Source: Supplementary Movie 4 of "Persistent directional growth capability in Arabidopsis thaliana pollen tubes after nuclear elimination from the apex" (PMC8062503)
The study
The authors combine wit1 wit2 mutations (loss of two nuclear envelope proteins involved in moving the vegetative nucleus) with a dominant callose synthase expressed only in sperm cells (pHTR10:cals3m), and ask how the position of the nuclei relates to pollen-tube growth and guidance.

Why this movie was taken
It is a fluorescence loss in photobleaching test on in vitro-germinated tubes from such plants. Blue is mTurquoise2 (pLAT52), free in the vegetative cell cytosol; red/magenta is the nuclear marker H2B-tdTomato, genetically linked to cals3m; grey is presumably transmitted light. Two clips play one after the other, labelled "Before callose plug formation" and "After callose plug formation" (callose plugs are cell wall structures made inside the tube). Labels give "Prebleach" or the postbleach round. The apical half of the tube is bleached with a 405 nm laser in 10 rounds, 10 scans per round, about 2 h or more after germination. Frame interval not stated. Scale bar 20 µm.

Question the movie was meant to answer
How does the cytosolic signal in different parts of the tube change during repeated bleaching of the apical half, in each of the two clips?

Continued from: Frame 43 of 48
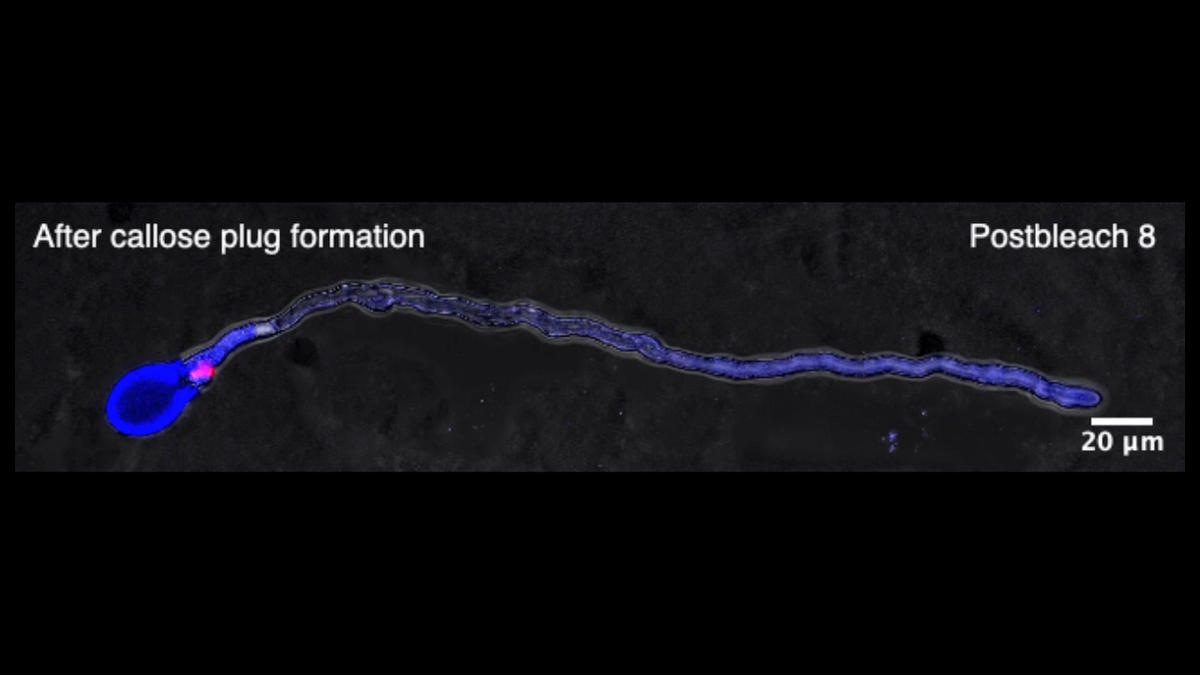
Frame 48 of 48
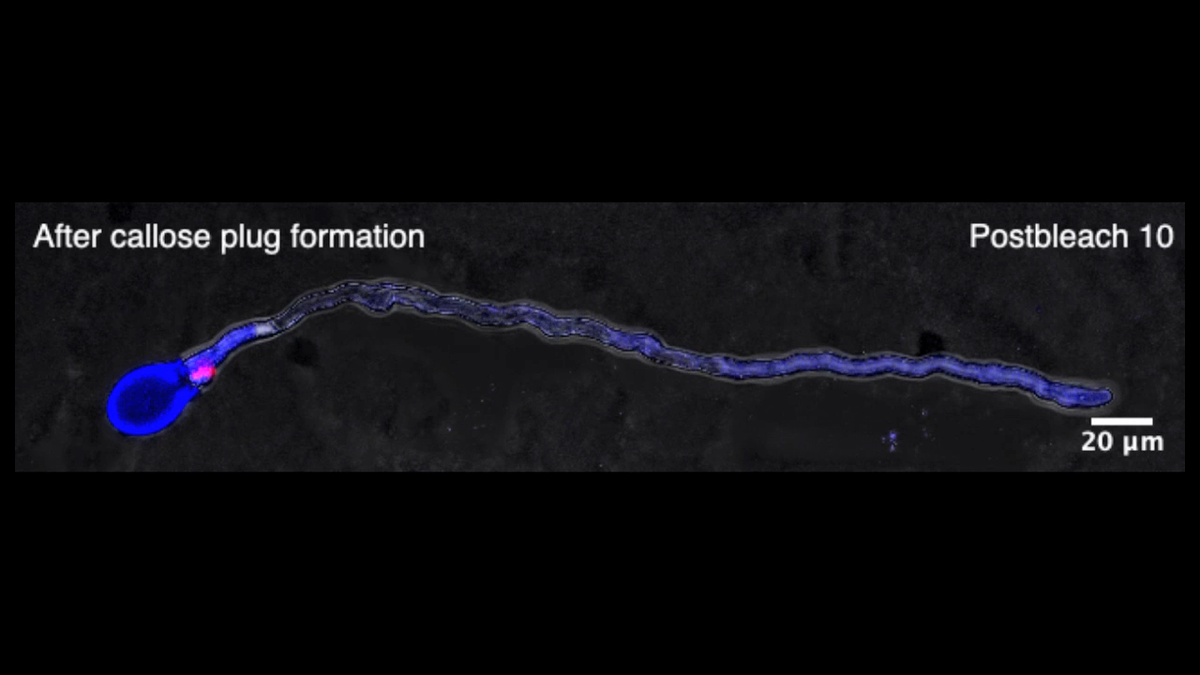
By round 10 the vegetative cell still holds two cytosolic pools. mTurquoise2 in the tipward tube is down to about 40% of its start in the bleached half and about a quarter to a third behind it, while the short segment between the pale spot and the nuclei has lost nothing measurable, so a substantial leak is unlikely. In the first tube the cytosol nearest the grain had fallen to about half by this stage, so the contrast supports a callose plug blocking exchange, although these are different tubes and callose is unlabelled.

The tip advances another 3–4 µm while the plug stays put. Meanwhile, from round 9 on, a vacuole-rich region pushes 15–20 µm farther tipward, leaving thin cytosol at the edges, and the stretch just behind it fills again with cytosol. Vacuoles and cytosol have therefore partly traded places, probably by streaming, rather than the vacuolated zone simply enlarging behind the apex. Local dimming and brightening there partly reflect displacement, not bleaching, and show that the tipward cytoplasm is still motile.

The H2B-tdTomato-marked nuclear material stays beside the grain, so this short stretch of growth continues without visible nuclei beyond the plug.

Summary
The vegetative cell builds the pollen tube by tip growth, and a callose plug can divide its cytosol so that living cytoplasm stays near the apex. Here the H2B-tdTomato-marked nuclei remain near the grain in two different tubes, consistent with failed forward transport. The frame interval is not given, so bleaching rounds serve as the clock.

In the unplugged tube (frames 1–24), free mTurquoise2 falls in both halves from round 1. By round 10 it forms a gradient, from about half of its starting signal beside the grain to a little over 20% in the bleached half. Protein probably reaches the bleached zone by diffusion and streaming. The nuclear signals first draw together, then creep about 5.5 µm toward the grain, and the tip does not advance.

In the longer tube (frames 25–48), a pale spot, probably the plug, separates a short grainward segment from the rest. That segment keeps its full signal through round 10, while the bleached half falls to about 40% and the stretch behind it lower still. Meanwhile the tip extends roughly 10 µm, faster toward the end, with no visible nuclei tipward of the spot.

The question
Before plug formation, bleaching the apical half depletes mTurquoise2 in the basal half too, without a sharp boundary, although the cytosol nearest the grain lags (frames 1, 7, 13, 19, 24). After plug formation, loss spreads through the whole tipward tube, beyond the bleached half, but stops at the pale spot; the segment beside the nuclei stays bright (frames 25, 31, 37, 48). The movie therefore clearly shows the contrast between one connected pool and two separated ones. It only partly proves that callose is the barrier, because callose is unlabelled and each condition is a single tube. General bleaching is a minor cause: a neighbouring tube keeps about 85–90% in the first clip, and the plugged segment loses nothing measurable in the second. Part of the step at the spot came from vacuoles moving in before bleaching (frames 25–28). Bleaching light spreading beyond the apical half, saturated grains and the longer distance to the plugged base prevent exact exchange rates or exclusion of a very small leak.

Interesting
First, the plugged tube grows about 10 µm (frames 25–48) while its visible nuclei sit behind the plug. Other work reports that tubes of this genotype, and sperm-less tubes with a stranded vegetative nucleus, keep growing after the first plug and can reach ovules, and proposes that transcripts made earlier sustain them [PMC9729840]. I am confident of the growth here, less so of its independence from new transcripts. Longer imaging with transcription or translation inhibitors, plus a DNA stain to exclude hidden nuclei, would test this.

Second, a vacuole-rich region advances 15–20 µm between frames 43 and 48, more than the tip does, while cytosol refills the stretch behind it. Vacuoles and cytosol probably trade places by streaming; whether the vacuoles also enlarge to keep cytoplasm forward is uncertain. A tonoplast marker with a separate, unbleached cytosolic marker would distinguish these.

Third, the unplugged tube's nuclear signals first converge (frames 1–7), then drift grainward together (after frame 13). Actomyosin streaming, which moves the vegetative nucleus back and forth in normal tubes [PMC11211427], may carry nuclei poorly coupled to forward transport. The drift is convincing, its cause speculative, and laser stress is possible. Unbleached controls, actin or myosin inhibitors, and separate vegetative and sperm nuclear markers would help.

